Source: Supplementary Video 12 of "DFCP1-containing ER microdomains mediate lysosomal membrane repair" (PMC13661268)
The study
The authors damage lysosome membranes in cultured human cells, mostly with LLOMe, a compound that rapidly and specifically damages lysosome membranes, and ask how cells respond. One protein they follow is DFCP1, an ATPase with an ER-targeting domain and two FYVE domains that bind the lipid PI3P; it was previously known from sites of autophagosome formation on the ER.

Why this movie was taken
To view DFCP1 and lysosomes together, close up, in a living cell. The cells are U2OS cells lacking their own DFCP1 and stably expressing mNeonGreen-tagged DFCP1 (green). They also transiently express HaloTag-tagged LAMP1, a lysosome membrane marker (magenta). Halo ligand (50 nM) was given for 10 min, followed by LLOMe (250 µM according to the methods). One merged panel, Nikon CSU-W1 SoRa microscope, one frame every 6.52 s; the printed clock (min:s) runs from 00:00 to 04:01. Whether 00:00 is the moment of LLOMe addition is not stated. Scale bar 1 µm.

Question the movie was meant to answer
In the presence of LLOMe, do the amount, shape and position of the DFCP1 signal change relative to LAMP1-positive structures, and if so when?

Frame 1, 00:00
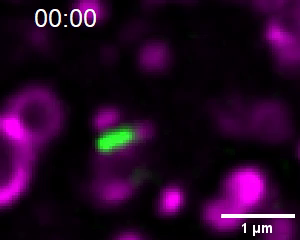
Lysosomes are acidic, hydrolase-filled compartments whose limiting membrane, marked here by LAMP1, keeps their contents out of the cytosol. LLOMe enters them and is polymerised by cathepsin C into membrane-disrupting products. From other work, cells respond within minutes by recruiting ESCRT proteins, by PI4P-driven ER contacts that deliver lipid, and, if repair fails, by lysophagy. DFCP1 could join this response through its PI3P-binding FYVE domains, its ER-targeting domain, or both, and its ATPase activity might help remodel membrane. The movie asks whether DFCP1 changes in amount, shape or position relative to lysosomes.

At the clock's start, the lysosomes are a mixed population: larger ones show LAMP1 as a rim around a dark lumen, while others are small puncta close to the resolution limit. DFCP1 is already concentrated in one short rod, roughly 0.5 µm long, lying against small LAMP1 bodies at its side and one end and along the upper edge of a dimmer LAMP1 structure. A much fainter DFCP1 patch sits at that structure's lower side. The other lysosomes in view carry no obvious DFCP1, so the accumulation is local. It may be an early damage response or a pre-existing PI3P-rich ER site such as an omegasome; without the time of LLOMe addition, one frame cannot distinguish these.

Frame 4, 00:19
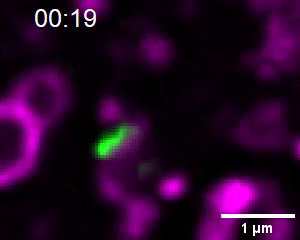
DFCP1 stays assembled in the same rod and moves with the dim LAMP1 structure beneath it, which suggests a stable attachment rather than a chance overlap. Over 19 s the rod tilts more steeply and narrows somewhat, and a weaker tail of DFCP1 extends from its upper end along the faint LAMP1 border. The small LAMP1 body beside the rod edges away while the rod stays with the dim structure. That structure now looks more like a lysosome with a curved rim, making it the likelier partner. The faint DFCP1 patch persists on its other side, so DFCP1 may occupy two separate domains of one membrane.

The tilt probably reflects the lysosome turning or changing shape, though DFCP1 redistributing along the membrane, or a closely apposed ER tubule moving with it, would look similar. The large neighbouring lysosomes shift without gaining DFCP1, so there is no sign yet of wider recruitment.

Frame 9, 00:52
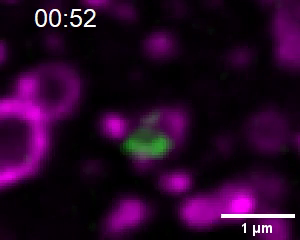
The DFCP1-bearing lysosome appears to turn, carrying its DFCP1 with it. The rod swings through upright to lie nearly crosswise while the faint patch travels in the same sense, staying roughly opposite. That shared rotation favours two domains on, or tethered to, one body, and weakens the earlier idea that the tilt was DFCP1 redistributing along the membrane. LAMP1 lies beside and below the DFCP1, with no complete rim resolved.

The rod holds its shape until about 00:39, then within two frames becomes a broader, dimmer, curved band with a weak centre. Probably a sheet, cup or ring first seen edge-on is now tilting toward face-on, which would also lower its peak brightness. Real spreading or partial loss of DFCP1 remains possible, as does a ring-like omegasome on closely apposed ER, a form known from starved cells. The other lysosomes remain without clear DFCP1, so its accumulation is still confined to this site.

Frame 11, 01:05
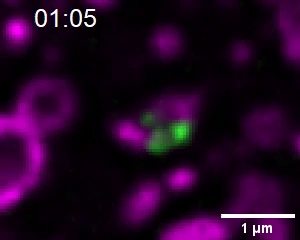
DFCP1 now resolves into uneven domains around the same lysosome instead of one continuous band. By 00:58 the end beside the dim LAMP1 structure is brightest, and by 01:05 it is a compact spot joined weakly to a dimmer lobe. The faint patch shifts to the structure's other flank and becomes a small, more distinct punctum. The band's rising bright end and the patch's sideways shift fit continued turning of the whole assembly.

Turning alone does not easily explain such asymmetry, so the earlier picture of a simple sheet or ring tilting needs adding to: DFCP1 is probably unevenly distributed, or clustering where PI3P or ER contact is richest. The bright spot also argues against steady DFCP1 loss.

The LAMP1 structure draws out to a point away from the DFCP1, and the small lysosome alongside elongates against the dimmer lobe. Pulling by motors or ER contacts could do this, but whether DFCP1 contributes is unknown. Other lysosomes remain without clear DFCP1.

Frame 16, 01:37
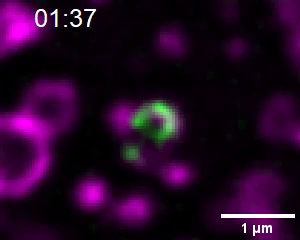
DFCP1 now resolves as a ring about 0.6 µm across, best explained by a flat annulus turning to face us. At 01:11 it is again a straight rod, brightest at both ends, as a ring looks edge-on. It then opens by 01:18, blurs at 01:24 and shows a clear dark centre by 01:31. The similar rod length and ring width argue against growth during this turn, though the rod at 01:11 (about 0.6 µm) is a little longer than the first one (0.5 µm). A spherical coat would not collapse into a rod. So the 01:05 asymmetry needs less DFCP1 clustering than I suggested, although the ring is still uneven, fading on one side by 01:37.

LAMP1 overlaps one arc, with only a trace in the centre, so DFCP1 could mark a lysosomal membrane domain or an omegasome-like ER ring against it. The frames do not show whether the ring encircles a lysosome or frames a damaged patch.

The second punctum keeps circling the main assembly in the same sense, about three quarters of a turn since the start, and stays within 0.3–0.65 µm of it. That favours two domains carried by one turning body. It has also brightened gradually to about three times its first signal, so it is probably recruiting DFCP1, though focus may contribute. Neighbouring lysosomes still lack clear DFCP1.

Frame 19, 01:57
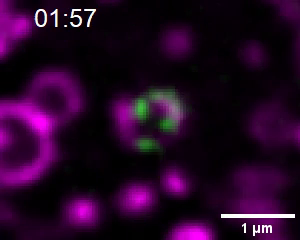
The DFCP1 assembly keeps its ring geometry, then appears to open on one side. At 01:44 it is a nearly closed, more even annulus, so the fading seen at 01:37 was not lasting loss. Within one frame, by 01:50, DFCP1 becomes a C with two bright spots about 0.4 µm apart and a dimmer arc between them, and this pattern holds at 01:57. A tilted ring crossing the thin focal plane at two points would look like this, though a real break, with DFCP1 concentrating at the free ends, is also possible.

LAMP1 follows the inside of the dim arc, showing lysosomal membrane closely lining part of the ring. A second LAMP1 crescent now lies on the opposite flank and reaches toward the separate DFCP1 patch, which has turned and flattened along that margin. Together these arcs make an uneven LAMP1 loop, still faint on one side, that passes by both DFCP1 assemblies. This strengthens the reading of two domains on one lysosome, although clustered small lysosomes could look similar. The second domain keeps the signal it had gained. Neighbouring lysosomes still lack clear DFCP1.

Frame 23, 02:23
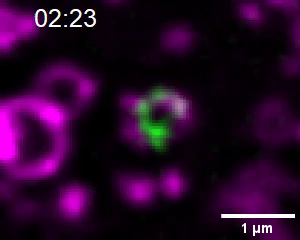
The DFCP1 ring closes again and the separate DFCP1 patch joins it, so the two now behave as one assembly. The gap left at 01:57 fills by 02:03. The patch touches the ring's lower margin by 02:10 and has no separate outline at 02:16, when a nearly continuous annulus, longest toward the patch at about 0.7 µm, surrounds a dark centre. Total DFCP1 signal rises by about a third between 01:57 and 02:03 and then stays near that level. Such a fast step suits more of the ring turning into the focal plane, and the rapid closure likewise favours tilt over a real break, though recruitment or DFCP1 moving back into the gap could add.

By 02:23 DFCP1 is brightest at the junction, with a short tail beyond it and a narrower central opening. Two DFCP1 domains may have coalesced, or the turning assembly may have brought them into overlap; the narrowing could equally be tilt.

LAMP1 coincides with DFCP1 on the ring's far upper arc and lies outside it on the opposite flank, so the lysosomal membrane contacts the ring unevenly. The large neighbouring lysosome drifts further into view, bringing with it a bright LAMP1 mass at its far side, but still no clear DFCP1, so recruitment remains selective.

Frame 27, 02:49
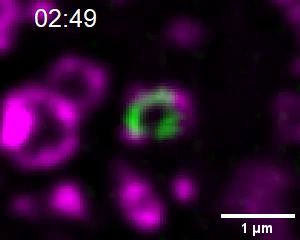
The DFCP1 assembly stays bound to its lysosome but keeps changing form every few seconds, with no clear net gain or loss. DFCP1 is brightest along one flank by 02:29, forms a nearly complete ring at 02:36, shows a tail again at 02:43, and by 02:49 is an arch open at the bottom, with a bright limb on one side and a separate lobe on the other. The tail's return weakens the idea that the two DFCP1 domains had coalesced; a second domain turning in and out of overlap, or a flexible extension, fits better.

LAMP1 now borders much of the ring's outside, and at 02:43 a LAMP1 arc runs from the ring's flank to the tail. DFCP1 therefore probably occupies domains on, or ER pressed against, one lysosome's surface, although adjoining small lysosomes remain possible.

A faint LAMP1 bridge reaches a small lysosome below at 02:36 but is gone by 02:43, suggesting brief contact or a passing tubule. Another LAMP1 body then meets that lysosome; neither gains clear DFCP1.

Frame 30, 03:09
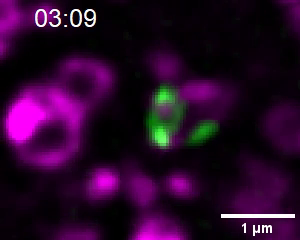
DFCP1 now separates clearly into two assemblies on what is probably one lysosome. The main ring is a C at 02:56 and a lumpy, narrower ring with a dim patch beside it at 03:02. By 03:09 it is a narrow upright ellipse, brightest at its two poles. Its length, nearly 0.8 µm, is no shorter than the ring's earlier width, so it is turning toward edge-on rather than constricting. The patch has sharpened into a rod about 0.4 µm long, perhaps a second disc or ring seen edge-on.

LAMP1 arches from the ring's upper end and fades toward the rod, leaving a dark, lumen-like space between the two. The ring and second domain again face each other across LAMP1 membrane, much as they did around 00:30, so the lysosome has probably made about one full turn. This strengthens the two-domain reading and argues against the coalescence proposed at 02:23. A trace of LAMP1 inside the ring suggests that DFCP1 frames lysosomal membrane, though out-of-focus membrane could also explain it.

The rod carries four to five times the initial patch's signal. Because much of that rise was already present by 01:37, DFCP1 gain is likelier than a better view alone. A LAMP1 body approaching the ring's upper pole still lacks clear DFCP1.

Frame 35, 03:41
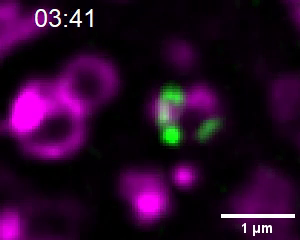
The two DFCP1 assemblies now hold a steadier arrangement around what is probably one lysosome. The ring, still seen obliquely or nearly edge-on, alternates between a narrow ellipse (03:22), a slim rod (03:35) and two bright poles (03:41), which fits small rocking movements. Its long axis stays near 0.75 µm, against 0.5 µm when it was edge-on at the start and 0.6 µm at 01:11. The ring has therefore probably widened rather than constricted, although an optical section through a different part of it could add to the difference. The DFCP1 rod keeps its place across the dark, lumen-like space, with LAMP1 arching between them, which supports two domains on one body. The rod keeps nearly all of its 03:09 signal, about four times that of the first faint patch, so its gain of DFCP1 appears sustained.

LAMP1 repeatedly overlaps the stretch between the ring's poles, and by 03:41 it lies on both sides there. This makes the out-of-focus explanation less likely: DFCP1 may frame a membrane patch or collar a lysosomal neck, though a second small lysosome pressed against the ring could look the same.

Small LAMP1 bodies below move and meet, and the large pair stays apposed, all without clear DFCP1.

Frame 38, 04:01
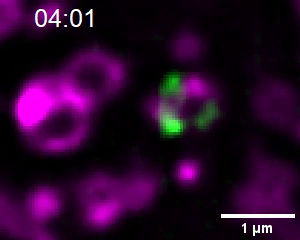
DFCP1 ends the recording still assembled in two domains beside the same lysosome. The ring rocks from two bright poles to a slightly more open, uneven ellipse, while its poles stay about 0.55–0.6 µm apart. At 03:54 the lower pole sends a lobe toward the rod, and at 04:01 a smaller lobe and a very weak bridge of DFCP1 still reach toward it. The two domains may be flexing closer together or touching, but they have not fused. The rod persists, turns slightly more upright, and fluctuates in brightness from frame to frame, ending dimmer than at 03:41 but well above the first faint patch.

LAMP1 curves from the ring's upper pole toward the rod around a dark lumen, and dimmer LAMP1 lies on the ring's opposite side. The ring could therefore collar a neck within one lysosome or sit where two lysosomes touch; a closely apposed ER ring also remains possible.

The neighbouring lysosomes move and regroup without gaining clear DFCP1. Over four minutes DFCP1 thus turns with one persistent site, the ring appears to widen and the second domain gains signal. Neither constriction nor a completed repair or scission event is visible, and whether LLOMe triggered the assembly remains unresolved.

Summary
Lysosomes keep their hydrolases behind a LAMP1-bearing membrane that LLOMe damages; other work shows that cells answer with ESCRT recruitment, ER lipid delivery or lysophagy. DFCP1 could join through its PI3P-binding or ER-targeting domains. At 00:00 DFCP1 is already a bright rod, about 0.5 µm long, against a dim LAMP1 structure, with a faint second patch nearby. The two turn together, by half a turn within the first minute and probably a full turn by about 03:00. The rod is edge-on again at 01:11, then opens into a ring by 01:31. Until 02:49 the ring repeatedly seems to open and close, best explained by a flat annulus tilting against an uneven LAMP1 loop. By 03:09 it is a narrow ellipse, and the second domain, now a clear rod, lies across a dark, lumen-like space arched by LAMP1. This arrangement, probably on one lysosome, lasts to 04:01. Neighbouring lysosomes move and regroup without clear DFCP1. No constriction, scission or completed repair is seen.

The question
The movie answers partly. Apparent shape changes: rod (00:00), uneven domains (01:05), ring (01:31), C (01:57), ellipse plus rod (03:09, 04:01). Much of this is rotation, but views at similar angles also differ: edge-on, the ring measures about 0.5 µm at the start, 0.6 µm at 01:11 and 0.75 µm at 03:35, so it probably widens. DFCP1 moves with its LAMP1-positive partner throughout, while LAMP1 lines an arc of the ring at 01:57 and flanks it by 04:01. The amount rises too. The second domain triples by 01:37, reaches four to five times its first signal at 03:09 and is still about three times it at 04:01. Total DFCP1 signal is roughly 1.3–1.5 times higher after 02:03 than in the first minute. This is one optical plane, and the earliest rod is clipped by the display, so total gain is less certain than that of the second domain. With no pre-LLOMe frames, known addition time or untreated control, the movie cannot show when DFCP1 first arrived or whether LLOMe caused it. In the study's whole-cell recording (Video 10) some DFCP1 foci exist from the start and become numerous only after about 8 minutes, so a pre-existing site cannot be excluded.

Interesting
1. The DFCP1 ring reaches about 0.75 µm, with LAMP1 inside or on both sides (03:09–04:01). It could collar a lysosomal neck, mark a contact between two lysosomes, or be an apposed ER ring. Starvation omegasomes also grow from a spot into a ring before constricting, over about 330 s (PMC10329651), so expansion alone does not separate repair from autophagy. In the companion ER recording (Video 13), begun just after LLOMe, a DFCP1 rod likewise becomes a ring beside ER within about 100 s. Ring geometry: fairly sure; widening: moderately sure; neck: speculative. Fast volumetric imaging with ER and LAMP1 markers, then correlative electron tomography, would discriminate; an ATPase-dead DFCP1 would test whether remodelling needs ATP hydrolysis.

2. One lysosome probably carries two DFCP1 domains, since they circle together and end on opposite sides of one lumen-like space. They could be separate PI3P patches or ER contacts. Fairly sure, though the second domain overlaps the ring from 02:10 to about 02:56 and clustered lysosomes could look alike. In the galectin-3 recording (Video 11) several DFCP1 assemblies also sit around one galectin-marked body. Three-dimensional imaging with a PI3P probe, with and without VPS34 inhibition, would test this.

3. Neighbouring lysosomes lack clear DFCP1, which suggests selectivity for damage severity, PI3P or lysosome state. Sure for this plane and period, unsure of cause; in Video 11 some galectin-marked bodies also lack clear DFCP1, so damage alone may not be enough. Imaging from before LLOMe with galectin-3, an ESCRT marker and an autophagosome marker would show whether DFCP1 follows damage, repair or lysophagy.

